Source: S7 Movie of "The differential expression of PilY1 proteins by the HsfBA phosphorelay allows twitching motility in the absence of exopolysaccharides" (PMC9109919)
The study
The authors use genetics, expression analysis and microscopy to ask how PilY1 pilus proteins, and the HsfBA phosphorelay, affect type IV pilus assembly and twitching motility in the bacterium M. xanthus, with or without exopolysaccharides.

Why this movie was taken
It is the wild-type reference for movies of pilus mutants. The cells also carry an extra copy of the major pilin with an added cysteine (PilA D71C, at the attmx8 site), labelled with a cysteine-reactive Alexa Fluor 488 maleimide dye; bright signal (shown in grey) reports labelled pilin. Live single cells are on carboxymethylcellulose-coated glass in a microfluidic channel, filmed by TIRF, which favours signal near the glass. Single panel, 13 frames. The caption says "5s time-lapse series"; it is unclear whether 5 s is the frame interval or the total length. No clock or scale bar is visible in the frames supplied.

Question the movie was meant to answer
Where is labelled pilin seen on wild-type cells, and how do any filaments and the cells behave over time?

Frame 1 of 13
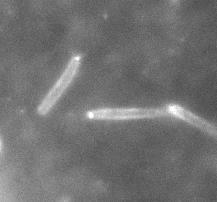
These rod-shaped *Myxococcus xanthus* cells pull themselves over surfaces with type IV pili. From other work, the pili are built at the leading pole: the ATPase PilB drives addition of PilA from an inner-membrane pool at the base, extending the fibre; its tip, thought to carry minor pilins and PilY1, sticks to a surface; then PilT drives retraction, returning PilA to the membrane and hauling the cell forward. The machines can switch poles, reversing the cell. Labelled PilA D71C should make this cycle visible, giving the wild-type standard against which mutants lacking pilus components can be judged.

At this moment labelled material is concentrated at cell poles. The isolated cell has a compact focus at one pole and a much dimmer opposite pole, and its neighbour has a stronger polar focus, as expected if pilus assembly is polarised. Each focus could be pilin gathered at the machines, very short pili or a tuft too dense to resolve. Weaker signal along the bodies, edged in the neighbour, suggests label in the envelope, probably including the pilin pool, though dye on other cysteines could contribute. The bright bend at the neighbour's far end is probably where it meets another cell. No filament clearly extends from any pole yet, and one frame cannot show movement.

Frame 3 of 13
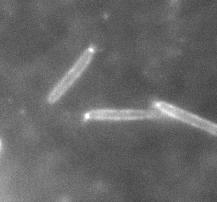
All three cells are now travelling with their bright, pilin-rich pole in front, as expected if pilus machines at that pole pull them. The isolated cell advances about a quarter of its length, mostly in the first step; then its leading pole swings sideways while its rear barely moves. The neighbour creeps forward and stalls. Because the cells head in different directions, flow is not carrying them.

Faint filaments project ahead of the poles in frame 2, and by frame 3 the neighbour's streak has given way to a short stub while the isolated cell keeps a wispy tuft. Retraction of attached pili could explain the jerky advance, but detachment or leaving the TIRF zone could also hide a fibre, and gliding motility is not excluded.

The bright bend is confirmed as a cell contact: a third cell's polar focus has slid over the neighbour's rear, fastest in the first step, and is now clearly its own pole.

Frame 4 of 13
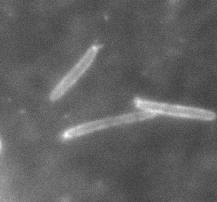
The neighbour ends its stall with a sudden pull. Its pilin-rich pole jumps forward by roughly a quarter of a cell length and swerves toward the side where its short stub pointed in frame 3. That match fits retraction of pili attached off-axis, which would steer the pole as well as haul the body. The stub is now reduced to a blur around the focus, but the retraction itself was not caught, and release of a trapped rear could add to the jump.

The third cell also advances by about a quarter length, pole first, and turns so that its whole body is in view. Its rear pole lacks a comparable focus, so all three cells show the same polarity. The two cells still touch, so one could be pushing or dragging the other.

The isolated cell creeps only slightly, bending near its front, while its tuft resolves into short projections pointing in different directions. Several pili probably share that pole, perhaps pulling against one another.

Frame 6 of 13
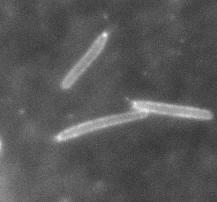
The isolated cell shifts from creeping to a sustained run, covering about a quarter of its length, faster in the second step. Its front and rear now advance together, so the pull reaches the whole body. Its side projection shrinks to a faint wisp beside a compact focus as movement resumes, then another weak wisp lies ahead. This fits opposing attachments giving way and pili retracting on one side, but detachment or fading from the TIRF zone remains possible.

The third cell provides the clearest filament yet. Its pole shows only a compact focus in frame 5, then a thin pilus about a tenth of a cell length projects obliquely in frame 6. PilB-driven extension is the likely cause, though an existing fibre could have swung toward the glass. The cell barely advances, so a visible pilus need not be pulling.

The neighbour creeps forward by roughly a tenth of its length, still touching the third cell. All three pilin-rich poles stay in front, with no reversal.

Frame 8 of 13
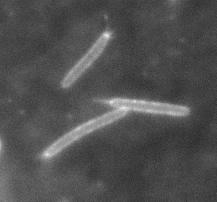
The third cell is now running pole-first for about 30% of its length, with the second step about twice the first, while a longer pilus comes into view ahead. The visible fibre reaches roughly a fifth of a cell length and swings into line with travel. Because its tip lies farther ahead even as the pole advances, this fibre is probably extending or newly made; other pili, or a retraction cycle between frames, could supply the pull.

The neighbour advances about a fifth of its length, also mostly in the second step, and turns, though no pilus is resolved at its focus. Its rear keeps nearly the same position against the third cell, so the pair may be mechanically coupled.

The isolated cell stalls even though, in frame 7, a faint filament about a quarter of a cell long links its pole to a fixed spot that was there before it arrived. By frame 8 the middle of that link has faded and short projections splay from the pole, with almost no movement of either end of the cell. The filament could have been anchored at the spot or merely lying across it; either way it delivered no visible pull, and it may have let go, retracted or left the TIRF zone. All three cells keep their polarity.

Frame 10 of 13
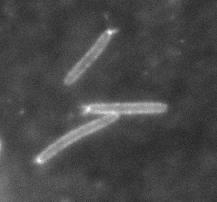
The third cell now gives its best candidate for a pilus doing work. Between frames 8 and 9 its forward fibre vanishes while its polar focus moves a little over half the way to where the fibre's tip had been, and the focus brightens by about 30% while the other two cells' foci do not. That fits PilT retracting an attached pilus and hauling the cell, with short pili or returned pilin now packed at the pole. The pole also veers to one side of the fibre's line, however, so other pili, or the neighbour it still touches, probably shared the load, and detachment cannot be excluded. The cell keeps running, covering about 30% of its length in two similar steps, with only short stubs at its pole.

The isolated cell extends a new thin pilus about a fifth of its length in frame 9, replaced by a short, sideways stub in frame 10, so its fibres turn over within a frame or two. It creeps less than a tenth of its length. The nearby spot stays put: a possible anchor, shed pilin or dye on debris.

The neighbour advances about a tenth, its rear slipping backward along the passing third cell, so their contact is a sliding one rather than a fixed coupling. No cell reverses.

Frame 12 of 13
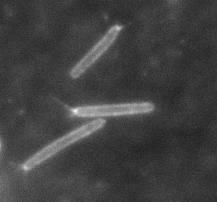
The third cell now gives the clearest view of a pilus lengthening. Only short stubs mark its pole in frame 10, then a thin oblique fibre of about a fifth of a cell length appears and reaches about a third in frame 12. The tip moves ahead more than twice as far as the pole does, which fits PilB adding PilA at the base. The cell still advances about 15% in two even steps, so something other than this lengthening fibre, perhaps shorter pili at the same pole, or gliding, must supply the pull.

The neighbour now shows pili too. As it advances about 16%, mostly in the first step, its compact focus dims by about a quarter and splays into a faint side wisp and a short stub pointing another way. In frame 12 the wisp reaches nearly a fifth of a cell length ahead of the pole, as if extending or swinging round. Pilin leaving the bunched focus for spread fibres would explain the dimming. The cell straightens and its rear clears the third cell, ending their contact.

The isolated cell makes one jump of about 15% and stalls. Fine projections splay from a bright focus after the jump, then the focus dims and one short stub and a faint wisp remain. The cell passes the fixed spot without turning to it, so the spot is not acting as an anchor now; similar fixed specks lie elsewhere on the glass, so it may be debris as easily as shed pilin. No pole reverses.

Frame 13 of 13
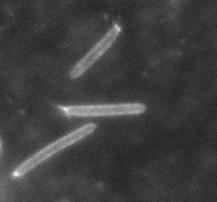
The third cell appears to have switched its long pilus from lengthening to shortening while it travels. The visible fibre falls to roughly half its length and its base thickens and brightens, while pole and rear both advance about 12%. PilT-driven retraction would explain this, but the tip also shifts sideways toward the line of travel, so it is not simply fixed to the glass; part of the fibre may have detached or left the TIRF zone. A second short stub now splays from the same pole.

The neighbour advances about 13%, its focus brightening as the faint wisp ahead of it disappears. Its gap from the third cell is now clear, so direct pushing cannot explain this step.

The isolated cell stays stalled, yet its sideways stub gives way to faint wisps on the other side, near the fixed spot without a clear link. Pilus turnover therefore continues without net movement. All three cells end the movie with filaments or bright pilin at their leading poles, and none has reversed.

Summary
Wild-type *M. xanthus* cells keep their type IV pilus machinery active at the leading pole and travel that way. From other work, PilB extends pili from an envelope PilA pool and PilT retracts them, pulling the cell when they are attached; the same labelled pilin forms a pool at the active pole (PMC7668184). Over frames 1–13 (about 60 s if 5 s is the interval, which the modest speeds favour over 5 s in total), labelled pilin stays brightest at the front of all three followed cells, with weaker envelope signal along their bodies. The third cell advances about 1.3 cell lengths, the neighbour about one and the isolated cell about three-quarters, in runs, stalls and swerves without reversing.

The third cell shows the cycle best. A fibre appears in frame 6, reaches further by frame 8 and is gone in frame 9 as the cell runs. Another lengthens through frame 12 and shortens in frame 13. The neighbour slides along the third cell and separates by frame 12, showing its own wisps in frames 11–12.

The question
The movie clearly shows where labelled pilin is: at the leading pole, as a focus, a tuft or thin fibres, plus weaker signal in the envelope (all frames; the third cell's rear pole is visible from frame 4). It also clearly shows that filaments come and go within one or two frames (frames 2–13) and that cells move pilin-pole first. It only partly shows that retraction drives movement. Frames 8–9 and 12–13 fit pulling, but detachment and loss from the TIRF zone remain possible, the pole does not follow the fibre's line exactly, and some fibres accompany little movement. In the study's companion ΔpilT movie, two cells with short polar filaments stay in place over the same number of frames, which supports retraction over gliding as the main drive; two cells, perhaps held by unretracted pili, do not settle it. This movie alone is a reference and cannot test PilY1 or HsfBA.

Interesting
1. Visible pili and movement are poorly matched. The isolated cell stalls with a fibre in frame 7, while the third cell advances as its fibre lengthens in frames 11–12. Opposing or unseen short pili could explain this. I am fairly sure of the mismatch, not its cause. Faster imaging with traction force measurement, in cells lacking gliding or PilT, would test it.

2. The polar focus brightens by about 30% as fibres disappear (third cell, frame 9; neighbour, frame 13), and the neighbour's dims as fibres splay (frame 11). Returned pilin may rejoin the polar pool. Confidence is low, since bunched pili would look alike and earlier work finds the pool whether or not pili are extending (PMC7668184). Bleaching the focus and measuring recovery, with and without PilT, could separate these.

3. The spot near the isolated cell is already there in frame 1, before the cell arrives, and stays fixed, as do similar specks elsewhere on the glass. It is therefore not deposited by that cell during the movie. It could be pilin shed earlier, or dye on debris; I am unsure which. Cell-free controls, PilA immunolabelling and an exopolysaccharide stain would help.

